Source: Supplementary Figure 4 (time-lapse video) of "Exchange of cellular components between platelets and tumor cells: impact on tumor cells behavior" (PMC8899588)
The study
The authors culture human cancer cell lines (prostate, lung, colon, breast) together with platelets isolated from human blood, and examine how the two cell types interact and whether this affects the tumor cells.

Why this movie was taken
It is the live-imaging part of the microscopy of platelet-tumor cell interactions. Tumor cells were pre-labelled with the lipophilic membrane dye DiD (red) and platelets with the lipophilic membrane dye DiO (green); platelets were added at time 0. Blue marks nuclei, probably Hoechst, although the live-imaging method does not name this stain. The tumor line is not stated for this movie; it is probably LNCaP prostate cancer cells, the line used for most of the imaging. Single-panel confocal view, 63x oil objective, 37 °C and 5% CO2, one image every 10 min from 0 to 240 min (clock printed in the frames). Scale bar 10 µm.

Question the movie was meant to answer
After platelets are added, how do platelets and tumor cells behave relative to each other over four hours, and where is each dye seen over time?

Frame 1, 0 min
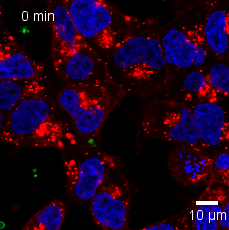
Two membrane systems have just been put together: adherent epithelial tumor cells, and platelets, the small anucleate blood fragments that stick to surfaces, release granule contents and shed membrane vesicles when activated. Tumor cells can bind platelets through surface receptors and may also internalize them or their vesicles. DiD and DiO follow lipid rather than any one protein, so the experiment asks whether the two membranes stay apart, touch, or end up in the same cell, by uptake, fusion or vesicle exchange.

At time 0 they are still essentially separate. The tumor cells have already internalized much of their DiD: it only faintly outlines the plasma membrane and concentrates in puncta clustered beside the nucleus, often in its indentation, probably endosomes and lysosomes gathered near the microtubule-organizing centre. Platelets are few in this optical plane, a few micrometres or less across, single or in tiny groups. Most lie in cell-free gaps, one showing a DiO rim as expected of a labelled surface membrane; one small group overlaps the thin edge of a tumor cell, on or beneath it, but DiO neither outlines nor fills any tumor cell.

Most nuclei are intact and in interphase, many lobed or indented. One cell holds scattered, condensed DNA clumps, either chromosomes in early mitosis or a fragmenting apoptotic nucleus; later frames should decide.

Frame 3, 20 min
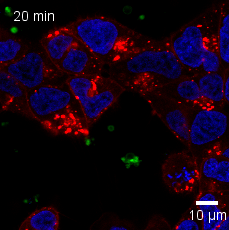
The tumor cells are remodelling faster than they are taking anything up. Two cells bordering the gap stretch and narrow by 10 min, then leave their place by 20 min, only dim cell edges and one nucleus remaining at the field margin. They leave thin DiD-lined strands across the vacated ground, probably retraction fibres still pinned to the substrate. Cell cover in this section falls from about three quarters of the field to about half. This is probably actomyosin-driven retraction as adhesions release; platelet products could trigger it, but so could handling or light stress.

More platelets now lie in this plane. A cluster about 6 µm across appears in the gap at 10 min and spans about 10 µm at 20, one member a hollow ring, either by aggregation or by an existing clump settling into focus. The small group at the tumor cell edge moves only 2-3 µm while that edge retreats to it, suggesting it is anchored to the substrate or tethered to the cell's tip. DiO is still not evident inside tumor cells.

The cell with clumped DNA stays round and unblebbed, its clumps now rod-like, favouring prometaphase over apoptosis.

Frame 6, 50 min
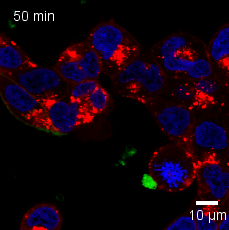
The tumor cells now include one that carries the platelet dye. In the cluster left of the gap, a spindle-shaped cell shows DiO faintly around its whole visible outline at 40 min, free edge and neighbouring borders alike, and that outline is nearly three times brighter at 50 min. A continuous line suggests lipid in the plasma membrane, by platelet or vesicle fusion or direct dye transfer, though a thin coat could look similar. Sparse inner DiO specks at 40 min become a clear perinuclear group at 50, overlapping DiD vesicles, so some labelled membrane has probably been endocytosed already. No DiO was seen there at 30 min, but the cell lay at the field margin and was not cut this way, so it may have met platelets out of view.

A dense platelet aggregate, about 10 by 6 µm, enters the plane at 40 min and touches the mitotic cell by 50 min, with no DiO yet spreading along that membrane. Its chromosomes have gathered into a radial rosette, confirming mitosis: late prometaphase or metaphase, probably seen down the spindle axis.

Elsewhere tumor cells contract and round, packing their DiD vesicles, and some left-cluster cells push out smooth, vesicle-poor bulges at 30 and 50 min, probably blebs. The platelet group at the retreating cell tip is no longer visible there.

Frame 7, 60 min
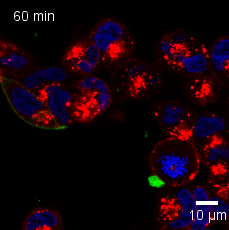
The platelet dye now behaves like a component of one tumor cell's plasma membrane. In the left cluster, the closed DiO outline is about two and a half times brighter than at 50 min, along both the free margin and the borders with neighbours, and strongest at the cell's pointed end. A lipophilic dye inserted in a continuous bilayer can diffuse around a cell within minutes, so this favours lipid incorporation over an adhering platelet coat, which would hardly reach between apposed cells. The signal stops at this cell's borders. Inside, DiO overlaps most of the DiD vesicles beside the nucleus, although DiD remains stronger there, fitting endocytosis of labelled membrane. Fusion and direct dye transfer remain indistinguishable; in another coculture DiO passed between cells with very little fusion (PMC4175751).

Contact alone does not give such rapid labelling: the dense platelet aggregate stays against the mitotic cell, which has shifted slightly, yet DiO remains confined to it. The chromosome rosette has tightened without separating, so anaphase has not begun.

Neighbouring tumor cells continue rounding and separating. Their smaller, dimmer nuclear profiles suggest the plane now cuts many at a different height, so nuclear shrinkage cannot be inferred.

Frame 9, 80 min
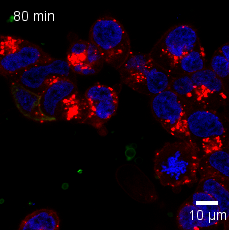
The one DiO-labelled tumor cell keeps platelet lipid in its membrane and inside, with no sign of spread to neighbours. Its outline falls to less than half its earlier brightness at 70 min and stays weak at 80, while internal DiO persists, including a ring-shaped compartment about 2 µm across at 80 min, probably a large endosome. Internalization, dilution or bleaching could dim the rim, but the focal plane has also shifted: many nuclei now show broader profiles.

Two platelets lie over the thin cytoplasm of an upper tumor cell at 70 min and are out of view at 80. In the gap, a platelet group with rings up to about 4-5 µm wide reappears within 3 µm of its place at 40 min, so it is probably stuck to the substrate. These hollow rings resemble ballooned platelets, a swollen procoagulant state known from activated aggregates (PMC5459805). The dense aggregate, still against the mitotic cell at 70 min, is gone at 80 except for a faint trace at the contact; it may have left the plane or detached.

The mitotic cell has not entered anaphase 80 min after its chromosomes were first seen condensed, suggesting delay, perhaps from light, which can prolong mitosis (PMC10620154), or DNA-dye stress. Its rosette becomes irregular and its margin scalloped with a small bleb, though the different section may contribute.

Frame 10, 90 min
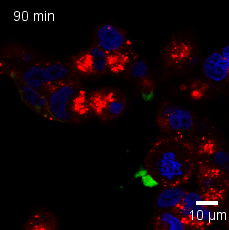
The platelet aggregate is probably still attached to the mitotic cell. It is back at nearly the same margin, so its loss at 80 min was most likely a focus change rather than detachment. The plane again cuts many tumor cells through smaller nuclear profiles and fuller DiD vesicle clusters, while the ring-shaped platelets in the gap have mostly left view. The wider gaps between cells are therefore weak evidence of further retraction. Despite this contact, the mitotic cell's membrane gains no detectable DiO away from the aggregate.

Another platelet group meets the narrow tip of an upper tumor cell. It combines a thin DiO ring about 5 µm wide with a thick, bright base that includes a smaller ring, so it is probably a swollen platelet with more compact ones attached, pressed against or over the tip. No DiO runs along that cell's membrane, so this is contact without visible transfer.

The previously labelled cell keeps a faint closed DiO outline, with brighter inner patches beside its nucleus, consistent with internalized membrane.

The mitotic chromosomes remain unseparated, extending the delay, but the cell's margin is smoother, so the earlier scalloping did not signal progressive blebbing.

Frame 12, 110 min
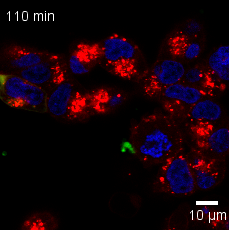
The platelet aggregate is attached to the mitotic cell rather than to the substrate: that cell and its neighbours shift together by roughly 12 µm toward the upper cells, and the aggregate travels with them while the left cluster stays nearly in place. Tension through cell-cell contacts could drive this movement. The aggregate's section shrinks by nearly half, through compaction, loss of material or a different plane, and DiO still does not spread into the mitotic membrane.

The DiO-positive cell is more clearly outlined by 110 min, with a strong mixed DiO-DiD patch at its outer end. DiO also covers nearly all the DiD vesicles in a dense group beside its nucleus, more intensely than before, which strengthens the case that platelet lipid accumulates in endosomes.

The platelet group on the narrow tumor cell tip shows a bright mass beside a faint thin ring at 100 min, then is absent; uptake, detachment and focus cannot be separated.

The mitotic chromosomes form an open-centred ring, as expected down the spindle axis, still without anaphase.

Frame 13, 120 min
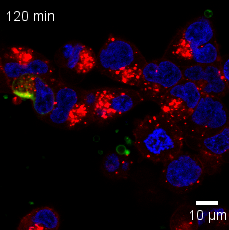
The DiO-positive cell is not uniformly labelled: platelet lipid is concentrated at its outer end. As this cell shifts inward by several micrometres, it brings into view a bright DiO-DiD band on its free margin, while DiO around its nuclear end stays faint. Platelet material probably adhered or fused there, out of sight, and supplied lipid to the rest of the membrane. DiO also fills the vesicle-rich region, overlapping DiD puncta and the space between them; with the perinuclear DiO seen earlier, endosomal entry is likely, though the band lies close enough to add to this signal.

An upper tumor cell rounds, parts from its neighbour and shows smooth, vesicle-poor bulges like those on left-cluster cells earlier, probably pressure-driven blebs. Its two DNA profiles could be nuclear lobes.

Ring-shaped platelets return as nuclear profiles broaden, fitting a focus change. Of those beside the mitotic cell, the nearest lies within about 1 µm of its margin and the ring about 3 µm away, so contact is no longer certain in this plane, although it could persist at another height. Its chromosomes remain unseparated.

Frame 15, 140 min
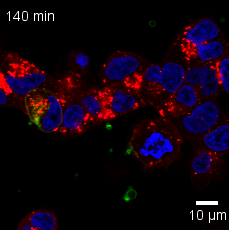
Platelet lipid begins to enter the mitotic cell's membrane. At 130 min only scattered DiO specks dot its margin; by 140 min platelets touch it again and faint DiO follows about half of its circumference, strongest on either side of the contact, with fainter fragments on the far side. That gradient is what lipid diffusing from a local source would produce, although a thin platelet coat could look similar. The chromosomes look more clumped but have not separated.

The first DiO-positive tumor cell clearly carries platelet lipid inside as well as on its surface. At 130 min, one section through its nucleus shows a bright, closed DiO outline and a separate DiO network among the perinuclear vesicles, overlapping DiD puncta. This makes overlying membrane a weak explanation and endocytosis of labelled membrane more likely, though dye exchange between internal membranes could contribute. By 140 min the outline is thinner but the internal signal remains, with a bright patch at the free margin beside a small platelet. Adjoining cells remain essentially unlabelled.

The rounded upper cell keeps smooth, vesicle-poor bulges, fitting continued blebbing.

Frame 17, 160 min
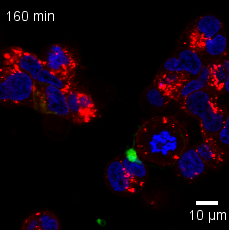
The tumor sheet is tearing in two while platelet lipid spreads around the mitotic cell. The bridge between the left and right clusters still holds at 150 min, but by 160 min the cells have pulled back to either side, leaving a gap of about 11 µm at its narrowest. Contractile tension exceeding cell-cell and substrate adhesion is the likely cause, and the dim, vesicle-poor bulges on the left cluster's edge fit blebbing.

The dense platelet aggregate is back on the mitotic margin at 150 min. Faint DiO covers about two thirds of that margin at 150 and becomes a thin, nearly continuous outline by 160, brightest beside the aggregate. At 150 min it also traces a small bleb of the mitotic cell, which favours lipid in the cell's own membrane over an adhering coat. A rounded tumor cell with two nuclear profiles also meets the aggregate, which may bridge the two cells, but shows no such outline.

The mitotic chromosomes stay unseparated. A second cell with condensed DNA appears briefly at 150 min. The first DiO-positive cell's outline has dimmed but stays closed, with weak signal beside its nucleus; the changing section may contribute.

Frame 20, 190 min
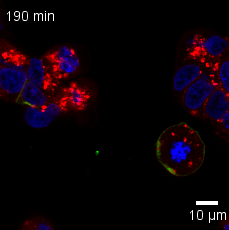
The mitotic cell's platelet label, now around its whole surface, deepens. At 170 min the dense aggregate still sits on its margin and the outline is complete, about twice as bright as at 160; by 180 min it has doubled again. The compact mass is then out of view and the scalloped edge is patchily labelled, but this section is lower, with many substrate platelets in view, so the aggregate may lie above it. At 190 min a smooth, closed DiO outline has two thick patches on the side where the aggregate had been attached. This sequence favours platelet material spreading and passing lipid into the plasma membrane, though a thin coat or partial detachment remains possible. Its internal vesicles carry DiD without detectable DiO.

The binucleate neighbour disappears by 170 min while the aggregate stays with the mitotic cell, so any platelet bridge was weak. The right cluster then retracts, leaving the mitotic cell isolated. Its chromosomes remain unseparated after more than three hours, consistent with prolonged arrest.

The first DiO-positive cell's outline becomes clearer again, so its earlier dimming was largely a change of section. Nearby blebbing cells show distorted nuclei, one extending into a bulge, and brighter, probably more compact chromatin, so some may be dying; DiO has not spread to them.

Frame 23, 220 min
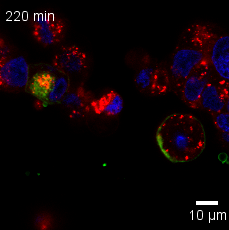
The first DiO-positive tumor cell now holds a large internal store of platelet-derived lipid. At 220 min DiO fills a granular mass beside its nucleus, overlapping nearly all its DiD vesicles and extending between and beyond them, while a faint outline still encloses the cell. This strengthens the case for endocytosis into perinuclear endosomes or lysosomes, although transfer into other internal membranes remains possible. Uptake was probably gradual: at 200 and 210 min the cell shows a thin closed rim with little DiO inside, but in lower sections where platelets reappear in the gap, so the mass was likely out of plane. A small DiO body that also carries DiD remains at its free margin, and adjoining cells still lack comparable label.

The mitotic cell keeps DiO all around its edge, and its two thick patches now form one crescent, probably platelet membrane flattened there and not fully incorporated. Unlike the first cell, it shows no internal DiO, perhaps because it was labelled later or because clathrin-mediated endocytosis shuts down in early mitosis (PMC3924242). Its chromosomes are still unseparated; their smaller profile fits a section nearer the edge of the DNA mass. The rounded, blebbing neighbours keep shifting.

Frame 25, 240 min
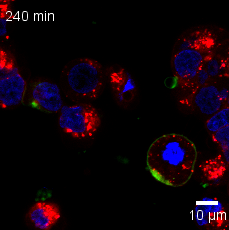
After four hours, platelet lipid is stable in the mitotic cell's membrane: a thin, closed DiO outline persists while the thick crescent stays local, as expected if lipid spreads from adherent platelet material that is only partly incorporated. A few faint DiO specks inside the crescent could be first uptake, but are too small to be sure. Its chromosome rosette is full-sized again and unseparated, so the small profile at 220 min was a section effect and the mitotic arrest persists.

The first DiO-positive cell is now cut through its nucleus, which hides most of the perinuclear store; its partial rim and bright marginal patch remain. At the right cluster, a ring-shaped platelet has DiO concentrated where it meets a tumor cell, suggesting adhesive contact, without visible transfer.

Between the clusters, one cell has a dense, wedge-shaped nucleus beside a vacuole, possibly dying. Most other tumor cells lack obvious DiO, so transfer is selective and contact alone is not sufficient.

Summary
Platelets adhere to tumor cells and, in a few cases, pass membrane lipid to them, while the tumor sheet contracts and breaks up. At 0 min the membranes are essentially separate, with most DiD already in perinuclear tumor vesicles. Tumor cells retract by 20 min, leaving fine strands behind, and some bleb from 30 min. One left-cluster cell already has a faint, continuous DiO outline when first cut clearly at 40 min; it brightens to 60 min. DiO also joins its perinuclear vesicles from 50 min, is strong there at 120-140 min and fills a large internal mass at 220 min, probably through endocytosis.

A platelet aggregate meets a mitotic cell by 50 min, but that cell's membrane gains DiO only from about 130-140 min, strongest beside the platelets, and is encircled by 160-170 min. The aggregate apparently flattens into a crescent that persists to 240 min, probably supplying lipid without being fully incorporated. The sheet splits by 160 min. Most tumor cells remain without obvious DiO, and the mitotic cell never reaches anaphase.

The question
The movie answers partly. Platelets approach, touch and stay with some tumor cells: the aggregate remains with the mitotic cell across most frames from 50 to 170 min and travels with it. DiO starts on platelets, then traces two tumor cell membranes (from 40 and 140 min) and enters one cell's perinuclear region (from 50 min). DiD stays mainly in tumor vesicles, with some overlap at contact patches; free platelets gain no evident DiD. Lipid transfer and probable uptake are therefore supported. Lipid dyes in single sections cannot separate fusion, vesicle uptake, direct dye transfer and a thin platelet coat, nor show entry of a whole platelet. The first cell's initial contact was not seen. Two labelled cells and shifting focus prevent any estimate of frequency.

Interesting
1. The mitotic cell has condensed chromosomes from 0 min, gathered by 50 min, and still unseparated at 240 min. Arrest is very likely; phototoxicity, DNA dye or platelet factors could cause it. Strong light lengthened mitosis only from about 20 to 29 min in another human cell line (PMC10620154), so light alone may not explain four hours, though exposures differ. Follow histone-tagged cells with and without platelets, DNA dye and frequent illumination, and test whether inhibiting the spindle checkpoint releases them.

2. This cell waits roughly 80-90 min between platelet contact and membrane labelling, then shows almost no internal DiO, unlike the first cell, which had both by 50 min. Platelet activation or spreading may gate transfer, and mitosis may restrict endocytosis (PMC3924242). Confidence is moderate for the delay, low for the causes. Image platelet activation and content-mixing reporters in 3D, comparing mitotic and interphase cells with endocytosis inhibitors.

3. Tumor cells retract within 20 min, and the sheet later splits and blebs. The shape changes are clear, but platelet dependence is unknown. Compare platelets, platelet releasate, buffer and low-light controls, with ROCK or myosin inhibition.

